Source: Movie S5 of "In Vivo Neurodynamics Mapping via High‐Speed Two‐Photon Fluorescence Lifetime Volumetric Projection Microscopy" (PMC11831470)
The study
The authors build a fast two-photon fluorescence lifetime microscope that uses an axially elongated Bessel beam, so each frame is a 2D projection of a volume, plus a deep learning network that denoises the images. They test it on cultured cells, zebrafish brain and mouse brain.

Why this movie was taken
It tests the method on neurons in the living mouse cortex (male C57, cranial window, depth 150-180 µm). The visual cortex was injected with the calcium indicator Oregon Green BAPTA-1, whose brightness and fluorescence lifetime both depend on calcium. No stimulus is described. Four panels show the same field: raw intensity (top left), raw lifetime (top right), network-processed intensity (bottom left) and processed lifetime (bottom right). Lifetime colour runs from blue (short) to red (long), over 0-4 ns in the raw panel but 1-2.5 ns in the processed one, so colours cannot be compared directly between them. Purple arrowheads mark single neurons the authors point out. Imaging was at 1 Hz; the printed clock runs from 00:00 to 00:52, read as min:s. Scale bar 25 µm.

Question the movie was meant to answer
How do the intensity and lifetime signals of individual neurons behave over time, and do the two readouts agree?

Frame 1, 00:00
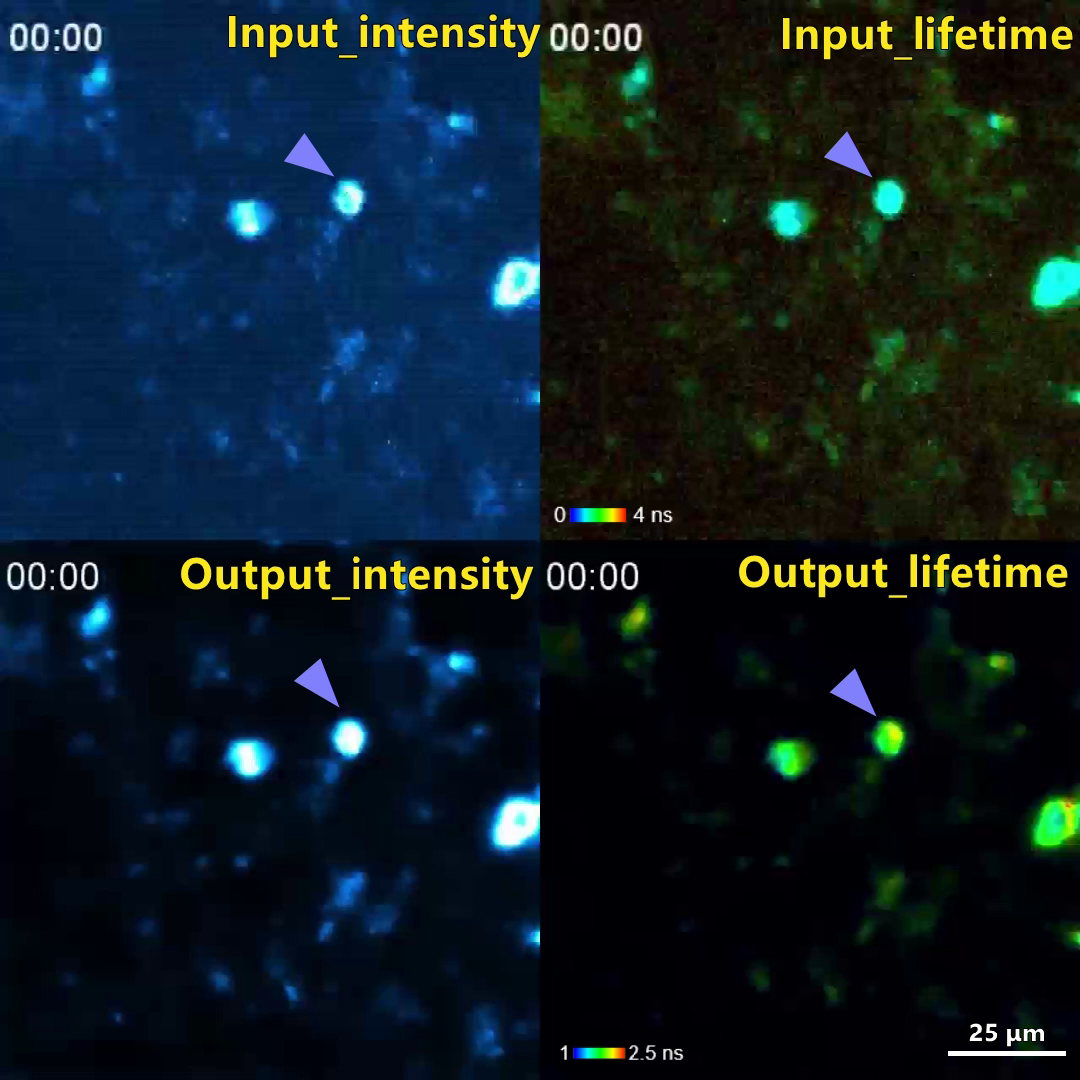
These are cells in the upper layers of living mouse visual cortex, probably layer 2/3 at this depth, loaded with Oregon Green BAPTA-1. When a neuron fires, voltage-gated channels admit calcium, which pumps, exchangers and buffers then clear, typically over about a second after brief firing. Calcium binding makes the dye brighter and lengthens its lifetime. Intensity also depends on how much dye a cell took up, whereas lifetime mainly reports the calcium-bound fraction, so the movie asks whether the two readouts change together in single neurons. At 1 Hz, it can follow sustained or summed calcium changes but not individual spikes.

At the start, dye is concentrated in a few compact cell bodies: the arrowed neuron, a neighbour of similar brightness, and a larger cell cut by the field edge with a dimmer centre, possibly its nucleus. Fainter patches are probably processes or weakly loaded cells, superimposed by the volume projection. In the processed lifetime map, the arrowed neuron has a somewhat longer lifetime than its neighbour, suggesting more calcium-bound dye despite similar brightness, although the dye's local environment or noise could contribute. One frame cannot separate firing from a high resting level. The dye also loads astrocytes, so the unmarked bright cells are not certainly neurons.

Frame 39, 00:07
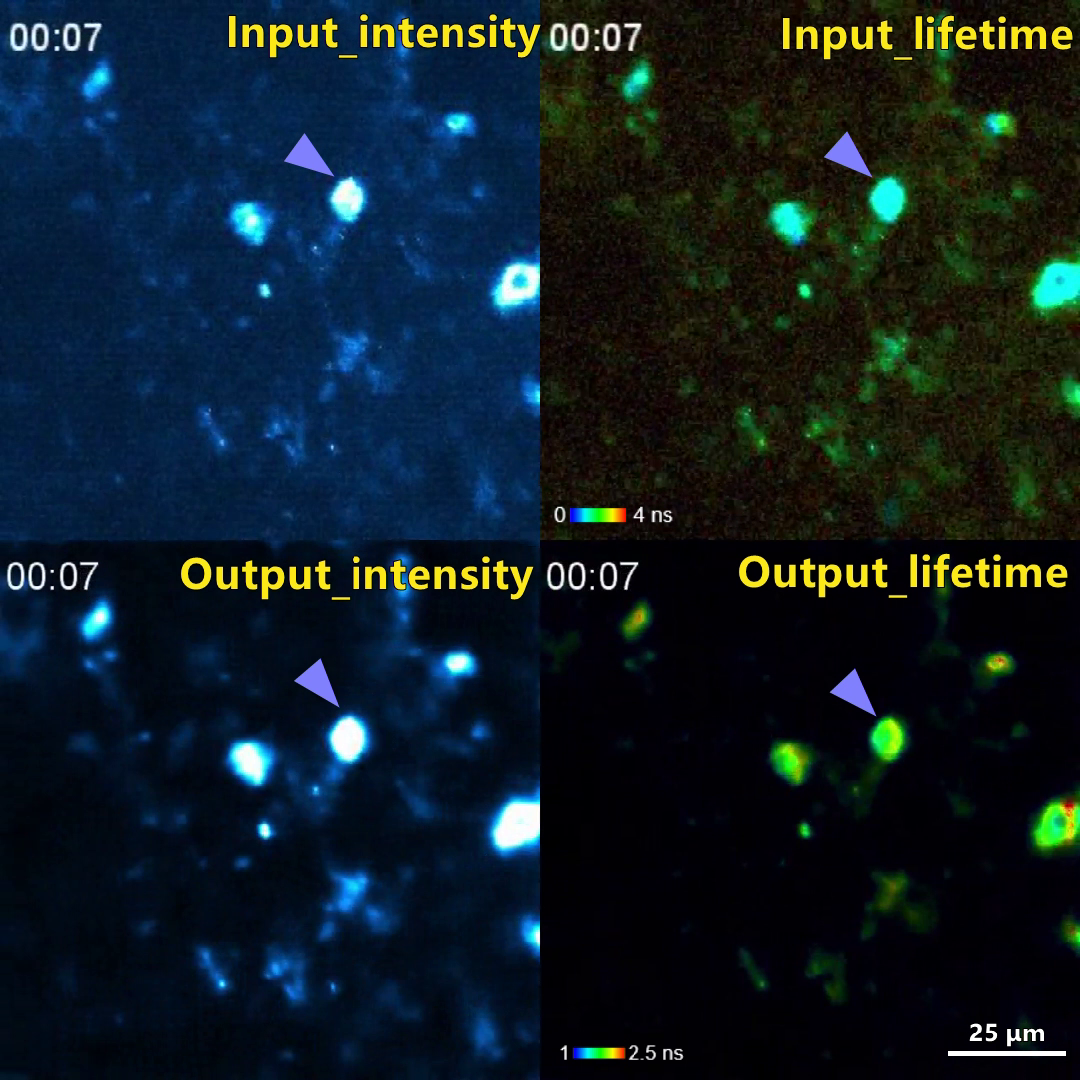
The arrowed neuron shows no clear calcium transient over these seven seconds. Its soma becomes brighter and looks larger in the raw and processed intensity, peaking near 00:06, but its lifetime does not follow: the processed value changes by less than 0.1 ns overall, apart from a brief field-shared step at 00:04, and the raw value shortens slightly. A calcium rise should lengthen the lifetime, so the extra light more likely means that more dye-filled cytoplasm lies within the imaged volume.

A slow shift of the living cortex, from pulse, breathing or relaxation, probably explains this. A spot about 2-3 µm wide, perhaps a process or a bit of concentrated dye, emerges below the neighbouring cell by 00:04 and persists, thin structures lower in the field sharpen, and the dim centre of the edge cell becomes more distinct in the raw lifetime map. Local calcium entry could brighten the spot, but would not explain the other changes. The neighbour's processed lifetime lengthens by almost 0.2 ns while it dims and its raw lifetime stays flat, so its readouts do not agree either. Brief field-wide jumps in the processed panels reflect display or processing, not synchronous firing.

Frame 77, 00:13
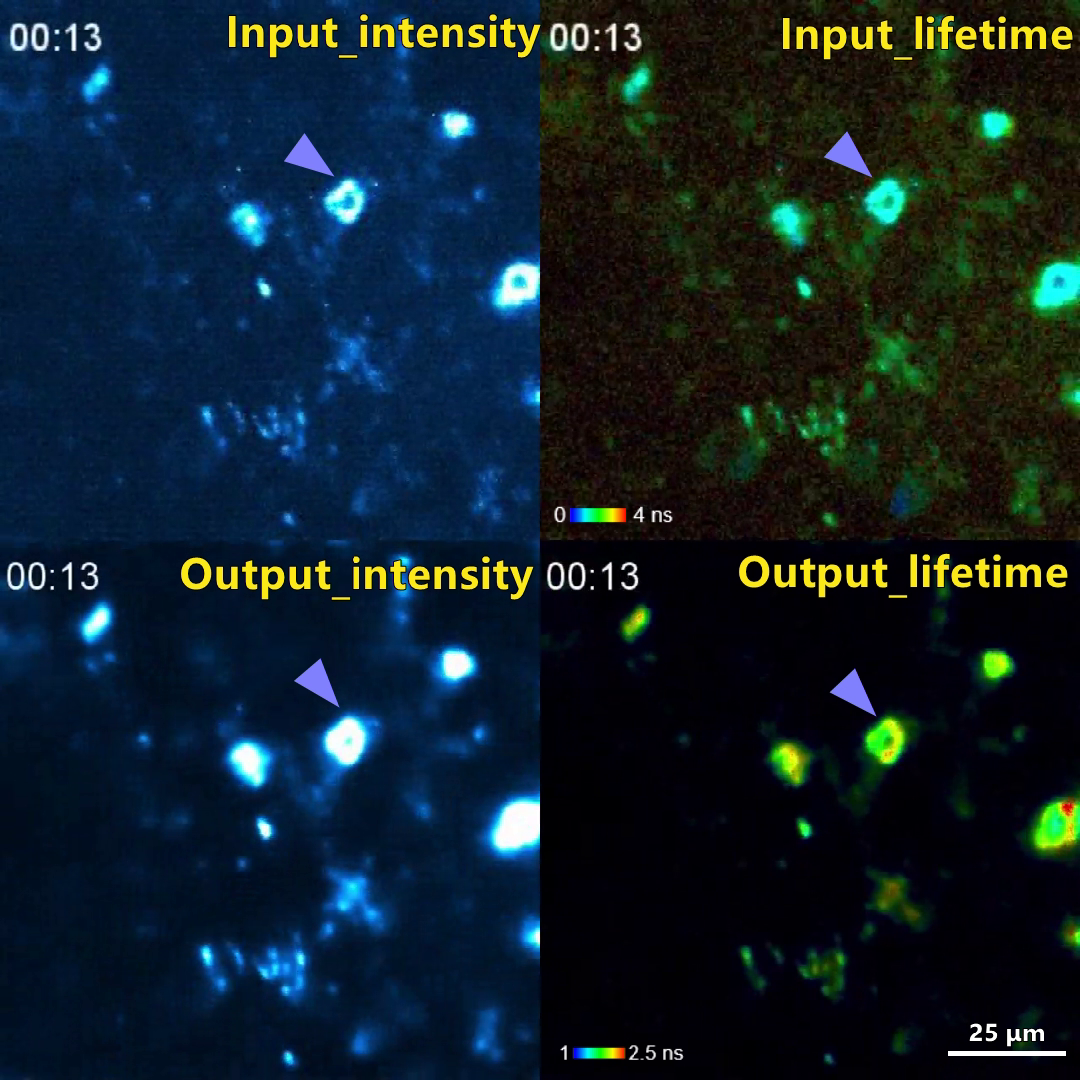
The arrowed neuron still shows no clear calcium transient; the cortex instead keeps shifting slowly, so a different level of the cell is sampled. From about 00:09 its filled soma gives way to a bright rim around a dim centre, clear in raw intensity by 00:13. The centre is probably dye-poor nucleus, partly masked by cytoplasm above and below it in the projection, though a vacuole is possible. A calcium rise would not carve out such a hole. The rim's processed lifetime climbs by about 0.1 ns, but the neighbour's climbs as much, so this is not specific to the arrowed cell.

Other structures fit the same drift. Beaded spots, perhaps varicosities on processes, emerge low in the field from about 00:10, and the small cell beyond the arrowed neuron grows larger and brighter from 00:11. That cell's raw lifetime shortens, the opposite of what calcium binding would do, so more of its dye-filled body has probably entered the volume. Near the beads, a few faint rounded patches become visible by 00:13 with raw lifetimes well below those of the somata, perhaps weakly loaded cells or autofluorescence. Here intensity follows geometry, and lifetime does not confirm activity.

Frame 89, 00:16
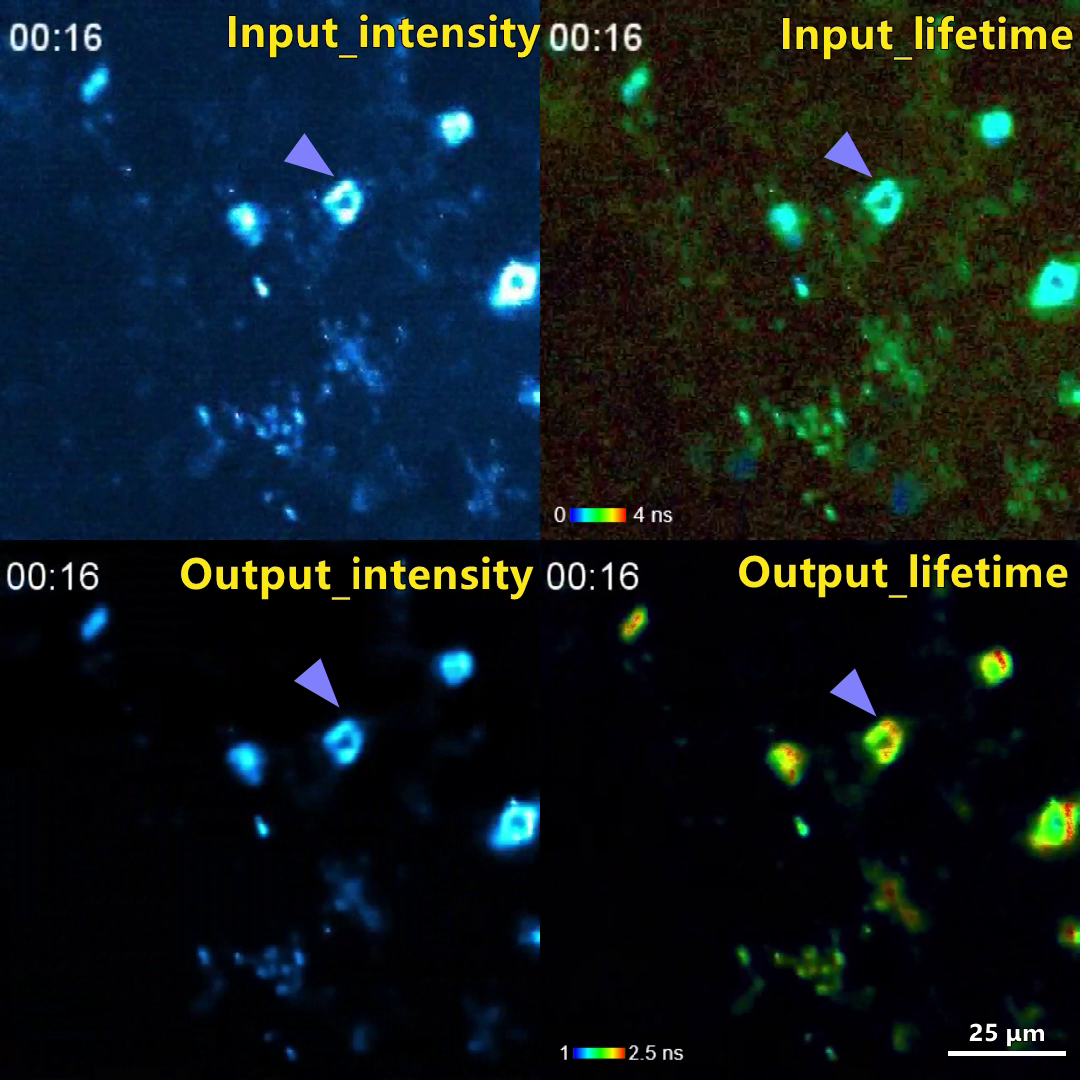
The cortex keeps shifting, and the arrowed neuron still gives no convincing calcium transient. Its cytoplasm now forms a cleaner ring in raw intensity around the persistent dim centre, as expected if the imaged volume is passing nearer the middle of a dye-poor nucleus. In the edge cell the opposite happens: its dim centre shrinks as the surrounding cytoplasm fills in. The small cell beyond the arrowed neuron widens further, and the beaded processes rearrange while several structures slide slightly the same way, so tissue motion explains this better than separate responses.

The processed lifetime lengthens in parts of several cells by 00:15-00:16, including the arrowed rim. Shared network activity could raise calcium in many neurons together, but the raw lifetimes show no matching rise, and the neighbour's lower end even looks shorter there. The coarser raw scale could hide a small increase, so synchronous activity remains possible but unsupported. The processed intensity dims across the whole field at 00:16 while raw intensity does not, so it does not indicate calcium clearance.

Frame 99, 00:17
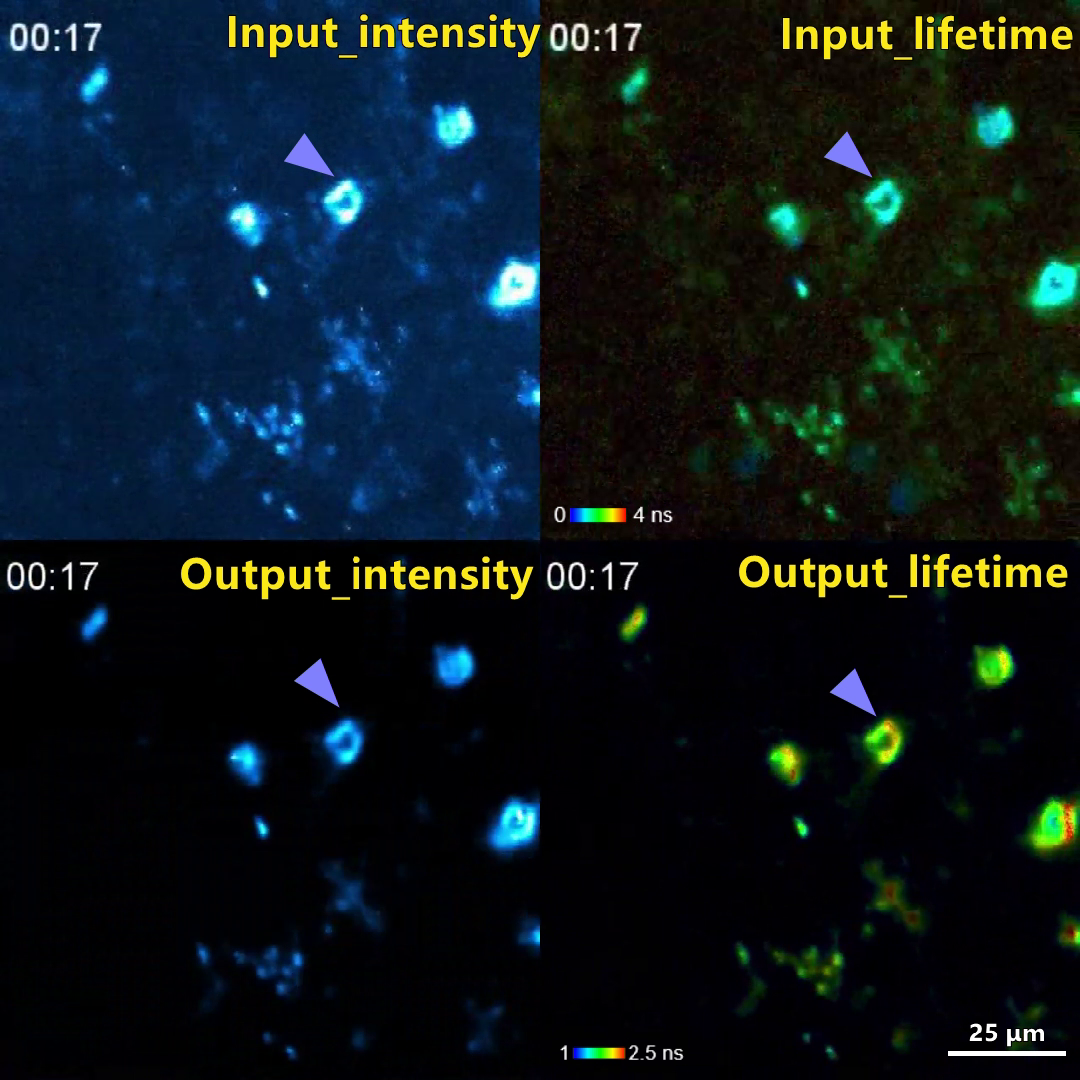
The small cell beyond the arrowed neuron changes most: it dims, broadens and loses its compact core within one sample, while its lifetime shortens in both the raw and processed maps. Falling brightness with shortening lifetime is what calcium clearance would produce, so here the two readouts agree. But clearance would not widen the cell's outline. More likely, drift has brought a broader, dye-poor level of the soma into the volume, perhaps including nucleus; the edge cell's dim centre also reads short in the lifetime maps. Both processes could contribute.

The arrowed neuron keeps its ring, with a slightly clearer centre and little change in rim brightness. A faint strand below the soma, possibly a proximal dendrite, becomes easier to see. Its rim and some other cells lose part of their longer processed lifetime without matching raw changes, which weakens the case for a sustained shared calcium rise at 00:15-00:16, though a brief one remains possible.

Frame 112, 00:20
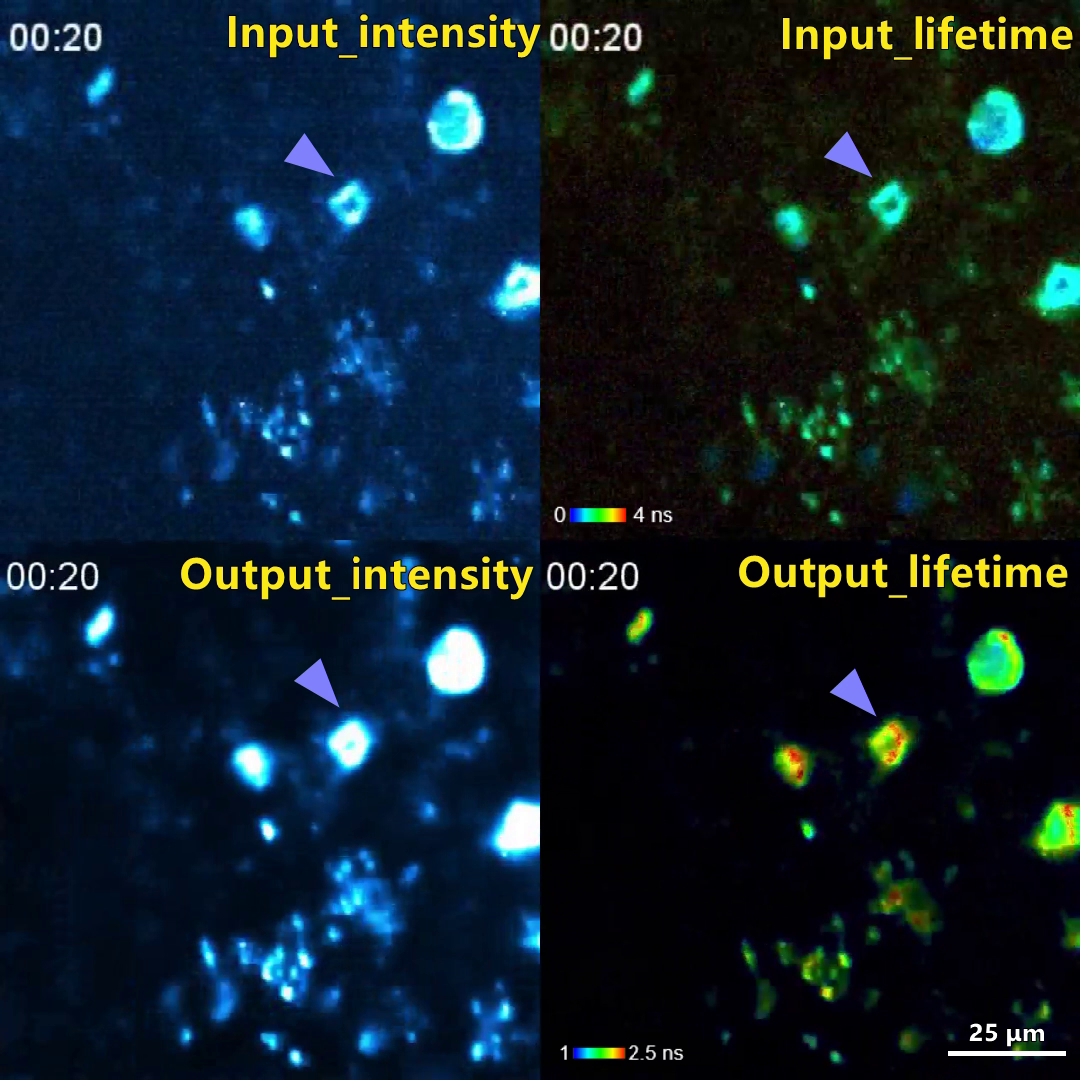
The cell beyond the arrowed neuron now proves to be a full-sized soma that the drifting volume had sampled only near one end. Between 00:17 and 00:20 its outline widens from about 8.5 to about 12 by 14 µm, mostly after 00:18, and its raw intensity resolves into a bright rim around a broad, dimmer centre, probably cytoplasm around nucleus. The centre reads shorter in lifetime than the rim, about 0.95 against 1.1 ns in the raw map, which supports a dye-poor level over calcium clearance. Real swelling this fast is less likely, since most other structures slide about 1-1.5 µm the same way and the beaded processes separate into more spots.

The arrowed neuron keeps its dim centre in raw intensity, and its rim brightens only in the rescaled processed panel. Its processed lifetime lengthens in patches, and the neighbour's peaks near 00:19. Both are dimmest in raw intensity at 00:19, but so are the edge cell and the background, so this dip is a field-wide fall in collected signal rather than calcium clearance. At 00:18 raw lifetime shifts even in background, so the lengthening is weak evidence for calcium entry.

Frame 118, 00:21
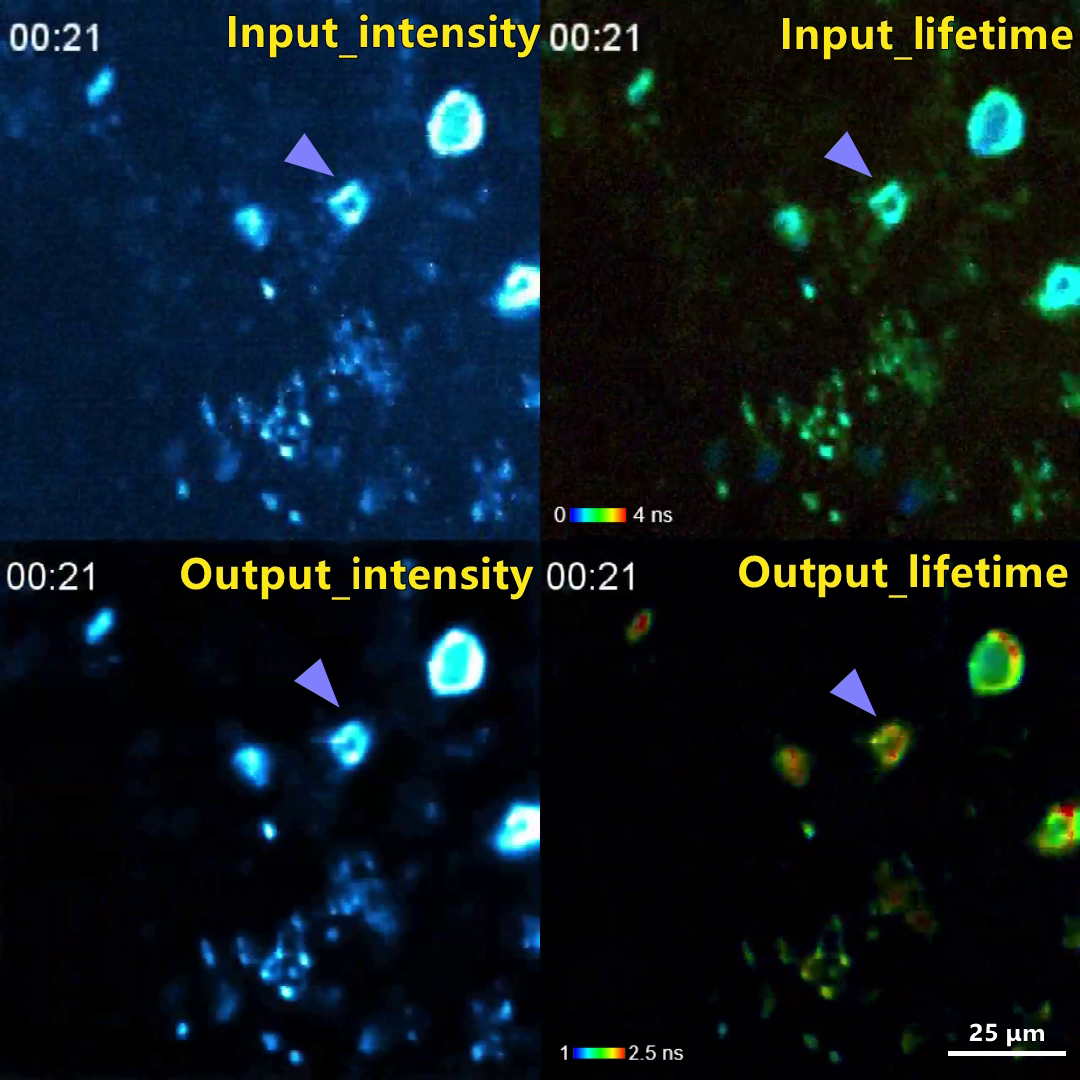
The large soma beyond the arrowed neuron is now sampled at a level where cytoplasm encloses its dim centre, probably the nucleus, on all sides. In raw intensity the rim closes into a fuller ring with little change in outline, and the centre stays shorter in lifetime than the rim. This fits slight further drift better than calcium clearance, which should not redraw the cell's internal layout. The shorter central lifetime could reflect less calcium-bound dye there or a different nuclear environment for the dye.

The arrowed neuron keeps its ring and shows no convincing transient. A thin line appears beside its soma, perhaps a neurite, though its straightness along the image rows also suggests a line-scan jump from motion. Longer processed lifetimes along the large soma's rim and in the edge cell lack a clear raw counterpart. Processed intensity again falls field-wide while raw intensity barely changes, so the cells have not lost calcium together.

